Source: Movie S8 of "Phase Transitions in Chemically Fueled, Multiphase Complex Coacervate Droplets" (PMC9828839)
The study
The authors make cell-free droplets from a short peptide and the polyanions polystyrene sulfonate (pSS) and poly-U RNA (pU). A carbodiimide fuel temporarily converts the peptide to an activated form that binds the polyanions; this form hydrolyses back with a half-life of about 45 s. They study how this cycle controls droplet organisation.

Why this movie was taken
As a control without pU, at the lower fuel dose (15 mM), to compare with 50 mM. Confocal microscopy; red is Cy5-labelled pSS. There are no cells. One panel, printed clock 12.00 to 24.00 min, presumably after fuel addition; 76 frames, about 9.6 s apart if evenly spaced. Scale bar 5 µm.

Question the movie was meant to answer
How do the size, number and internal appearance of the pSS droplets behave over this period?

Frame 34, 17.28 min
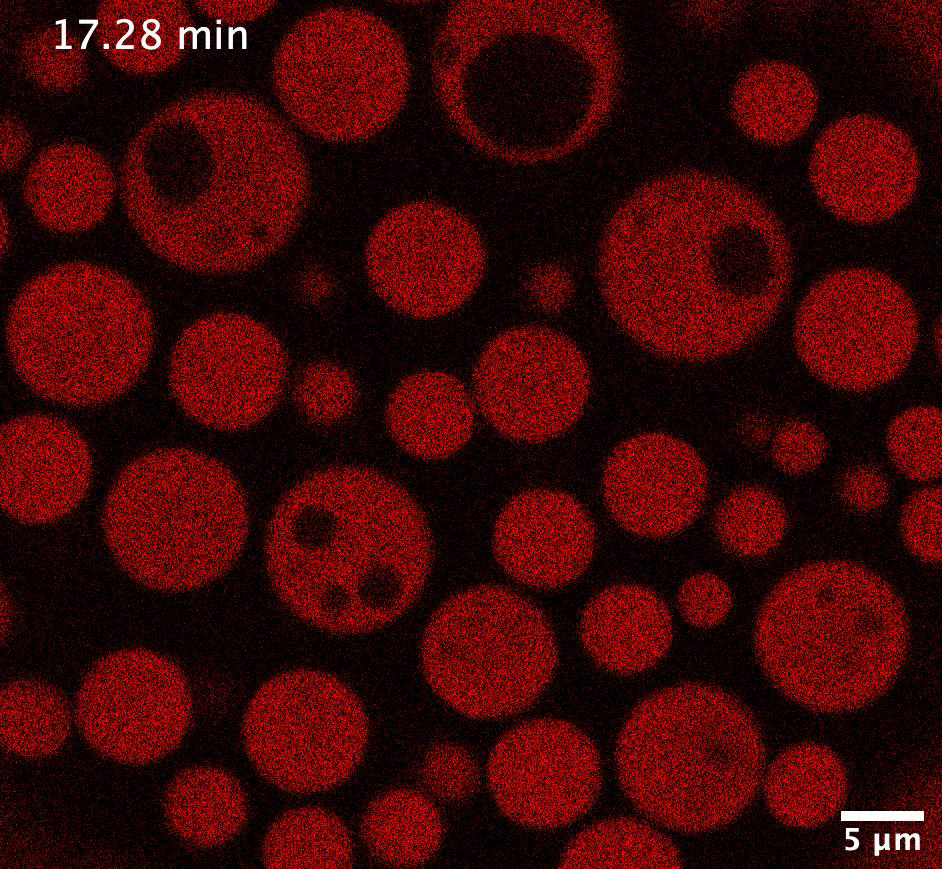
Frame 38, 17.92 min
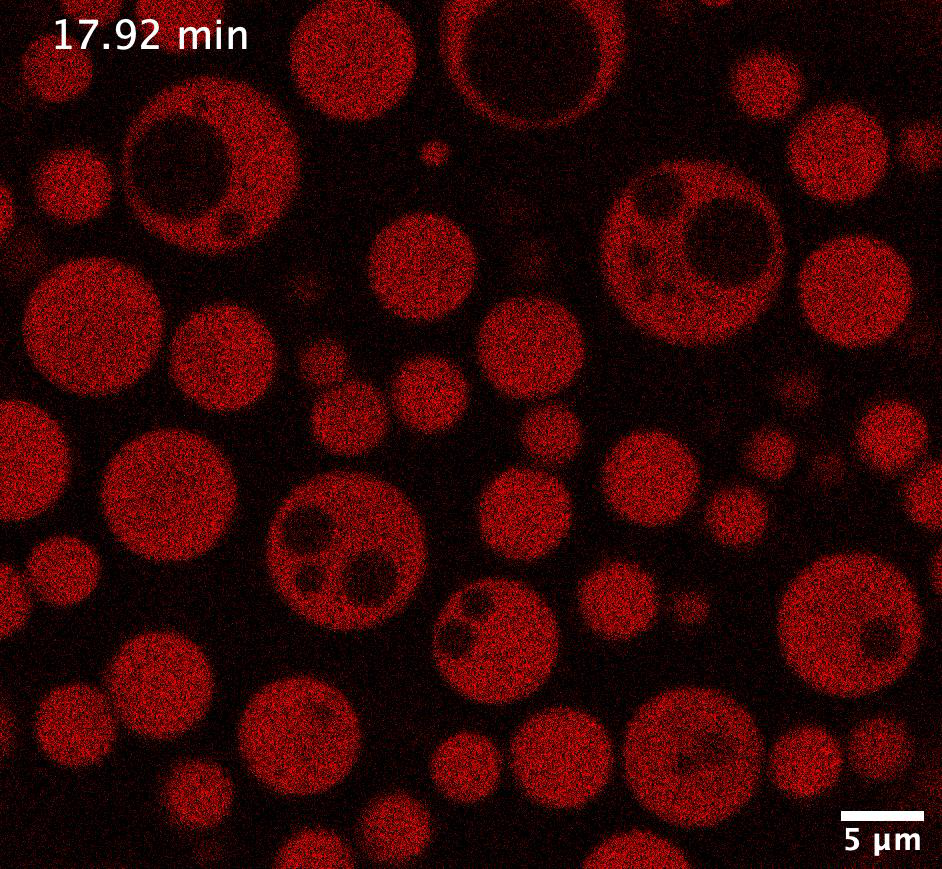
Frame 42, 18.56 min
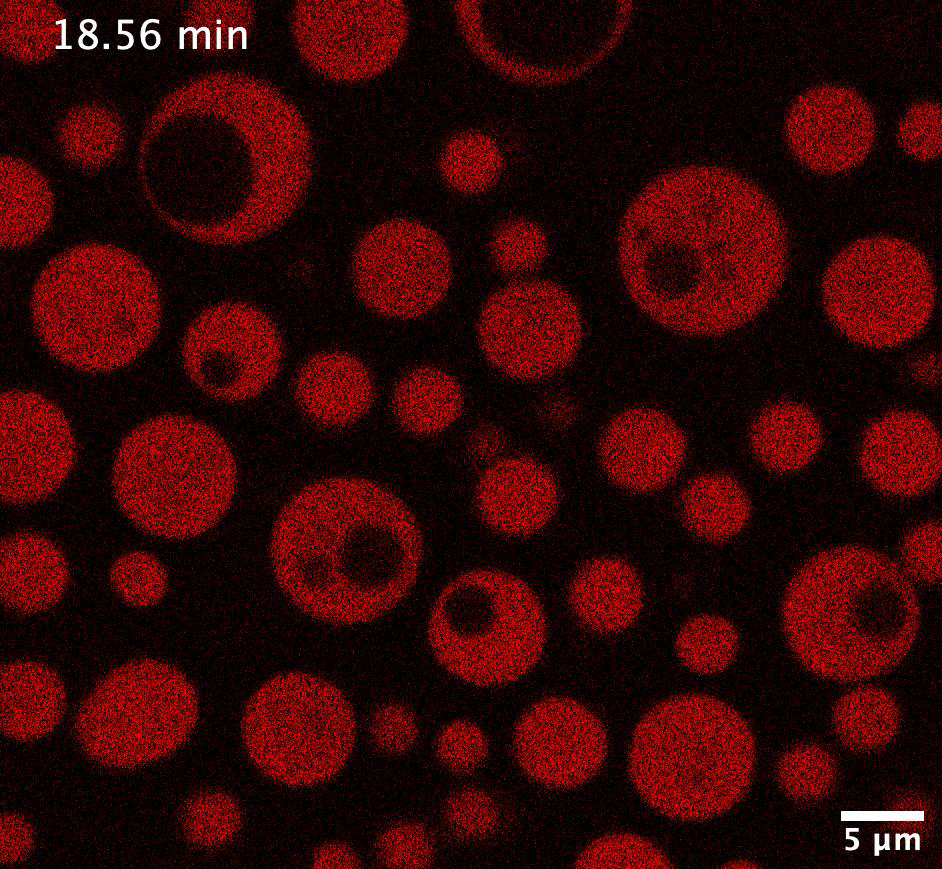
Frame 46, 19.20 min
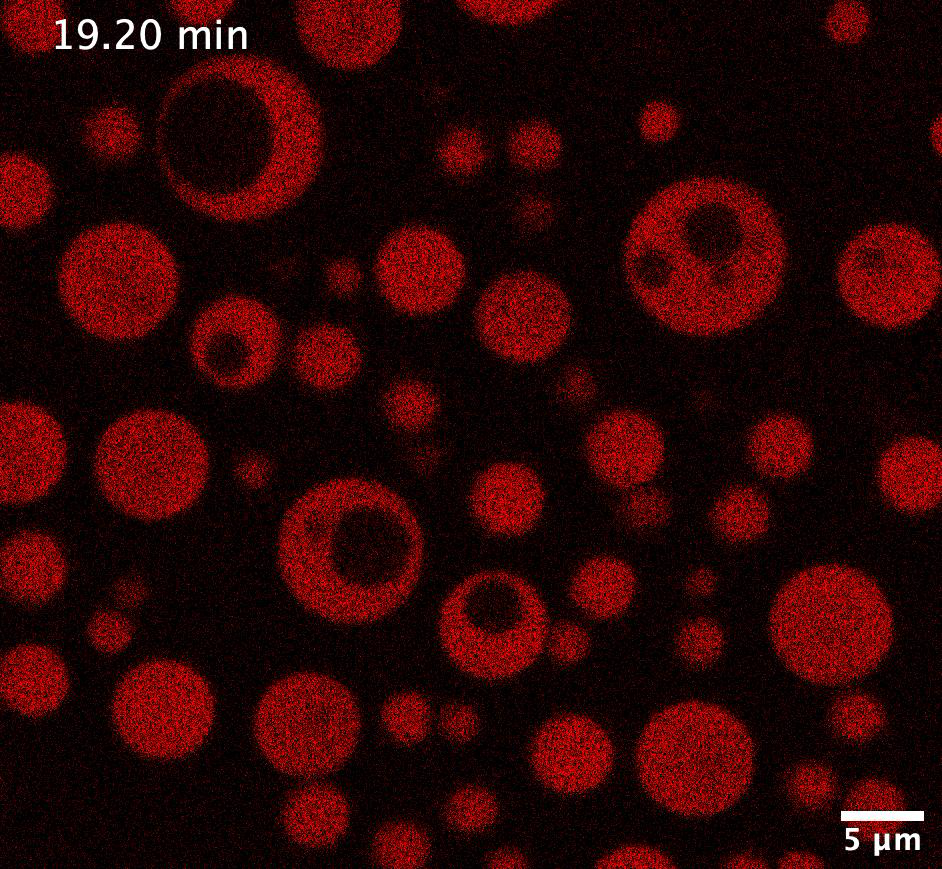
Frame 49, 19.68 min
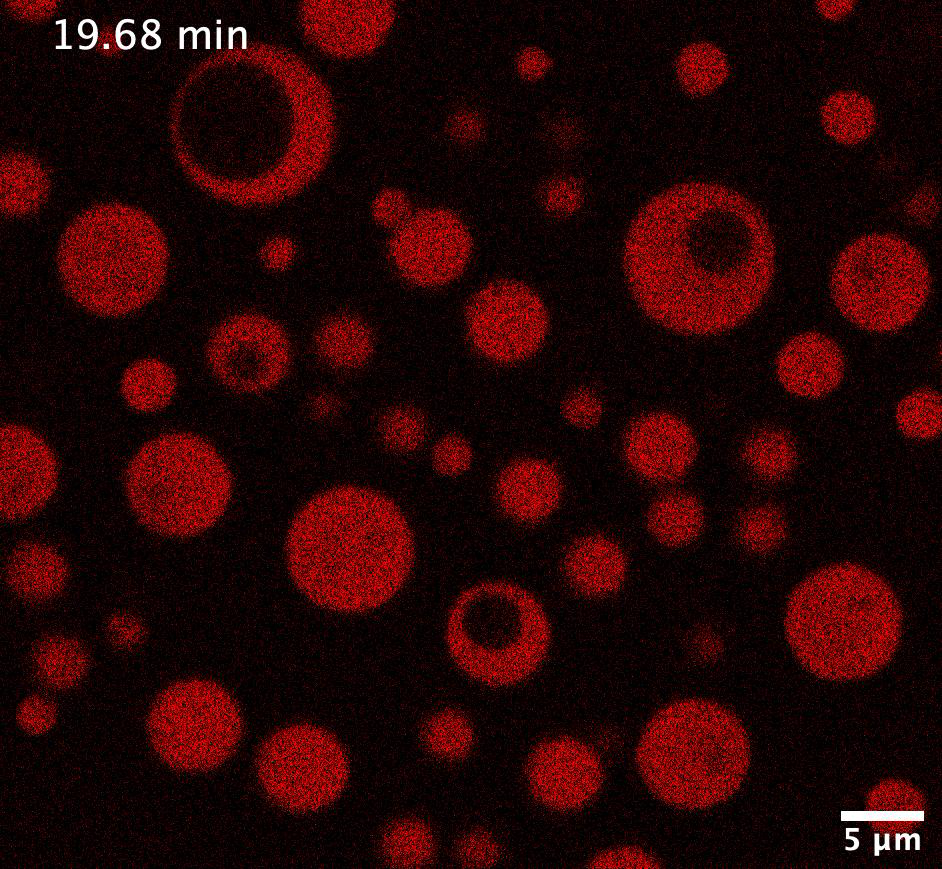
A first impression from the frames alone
One droplet repeatedly fills, empties and refills, with lengthening pauses between major losses. Seen: this droplet loses its main vacuole at about 17.2 min, 18.1-18.2 min, 19.8-20.0 min and 22.9-23.0 min, and after each of the first three losses smaller vacuoles are present or reappear and grow. The gaps are roughly 1, 1.75 and 3 min. The 17.2 min loss had no matching step in width and may be a change of section; the others came with narrowing. Inference: it may act as a relaxation oscillator, with steady internal demixing charging a vacuole that is discharged when a film breaks, and charging slowing as activated peptide runs down. The notes describe refilling but not the lengthening period. It rests on one droplet and three or four events.

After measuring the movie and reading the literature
Shrinking droplets repeatedly fill with and expel fluid
As fuel runs out, five of eight tracked polymer droplets lost internal fluid pockets at least twice, a behaviour already in print, while the claimed steadily lengthening pauses rest on one droplet and on which losses are counted.

These cell-free droplets are dissolving as chemical fuel runs out. One large droplet was said to fill with fluid, empty and refill, with lengthening pauses.

First, what fails. The lengthening is not confirmed: only this droplet, 1 of 8 tracked, gives more than one gap. Four chosen losses give gaps of 0.96, 1.76 and 3.04 min; a further measured loss at 18.8 min makes them 0.96, 0.64, 1.12 and 3.04, and a smaller one seen by eye breaks the order further. The tests that could settle it (z-stacks, an outside dye, many droplets, fuel level) cannot be run on one plane of one movie.

What is seen. All 4 named void losses are there, and refilling followed the first three. Beyond the droplet's ordinary shrinkage, the radius steps down in the same frame in 2 of 4, and one frame late in a third. The remaining material brightens beyond the neighbours' range in 4 of 4. Against this, the narrowing matches the lost sphere within 1 px in only 1 of the 4, it is too small at 17.2 and 18.2 min, and neighbours' radius changes spread widely. The 17.2 min event may partly be a changed section.

Loss of vacuoles is general here: 5 of 8 tracked droplets lose them at least twice (one known from the tracker only, one needing an event taken by eye), with single gaps of 1.4-2.7 min in the other four. Across 14 chosen transitions, narrowing exceeds baseline by at least 2 px in 9, and the radius fits volume loss within 1 px in 6. One droplet thins to a ring and collapses. Discharge to the outside is the best reading, about 85%; film rupture and deactivation-driven filling are inferred.

Elsewhere, core loss is seen in 1 of 4 other movies opened, in 3 of 3 tracked droplets, but with no clear refilling in any. A low-fuel-like movie shows 0 of 538 droplet-frames with voids, though it is partly saturated.

The source paper reports vacuoles without pU at 50 mM (S7) and none at 15 mM (S8), so this movie is probably S7. Figs 2 and 3 and the supplement text read show no discharge cycles; other figures were not viewed. PMC10582082, opened, already reports expulsion, collapse and repetition in chemically fueled droplets, and PMC10275875 cycles in DNA droplets. The cycle is known; only the untested idea of slowing discharge remains.

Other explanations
1. Voids leave the focal plane or the droplet rotates. For: narrowing fails to match at 17.2 and 18.2 min, the droplet moved at 17.2 min, and only one plane was taken. Against: narrowing of 4.7 and 5.8 px with no void left at 20.0 and 23.0 min, and brightening beyond the neighbours in 4 of 4. As main cause overall 8%; for 17.2 min alone about 30%.
2. Coalescence inside without discharge. Seen at other times (25->28 region; ring droplet 38->40), but it conserves volume and cannot give a narrower, void-free disc. 4%.
3. Fusion with a neighbour. Seen at 26->27; none seen at the four losses. 3%.
4. Irregular popping, with the lengthening produced by choosing events. For: added losses break the order. Four other droplets give one gap each: centre 1.44 min (38->39 to 47->48), top-left 1.92 (52->53 to 64->65, first by eye), lower right 2.08 (43->44 to 56->57), lower bottom 2.72 (38->39 to 55->56, tracker only). About 70% for the claimed trend; compatible with the best explanation.

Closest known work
Nearest: PMC10582082 (passages opened), chemically fueled peptide droplets at the end of their fuel. Vacuoles fuse into one; the interior 'could also be expelled if the surrounding coacervate phase was too thin, leading to the collapse of the spherical shell into a droplet'; 'this process was observed repeatedly until the coacervate-based droplets fully dissolved'; lower fuel gave no shells. Same: growth, expulsion, collapse, repetition, and the suggested cause. Left as new: only a change of the interval with time, not found in the passages read and not shown here. I did not check that the droplet composition is identical.
PMC10275875 (passages opened): enzyme-digested DNA droplets with multiple cycles of vacuole growth and popping, period several tens of minutes, up to 10 pops per droplet. Same kind of cycle, different chemistry.
PMC4756681 (abstract only): repetitive cycles of vacuolarization under an electric field.
PMC9828839 (source, opened): vacuoles, no cycles in the passages read.

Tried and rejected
The radial edge fit failed where droplets touch or rims are dim; watershed tracks were used instead. The first multi-droplet tracker crashed; the 'right' droplet found no seed and was never tracked, leaving 8. Automatic voids below about 20 px are largely shading and noise (17-20 px reported when none is visible), so small declines were not counted without looking. Top-left 'events' at 40->41 and 43->44 are timestamp-mask artefacts. In the eighth droplet (small left) the late drops were too unclear to count. A first void count in s007 gave 32/840 with loose filters; excluding overlay, image-edge and non-round objects gave 0/538, and the same type of detector gave 294/921 in the main movie, some of these being early, possibly faint or noise-level voids. s007 is partly saturated (35% of body pixels), which could hide faint voids. R dips in s008 at 30.2-30.5 min are shared by all three droplets and were treated as a focus excursion.

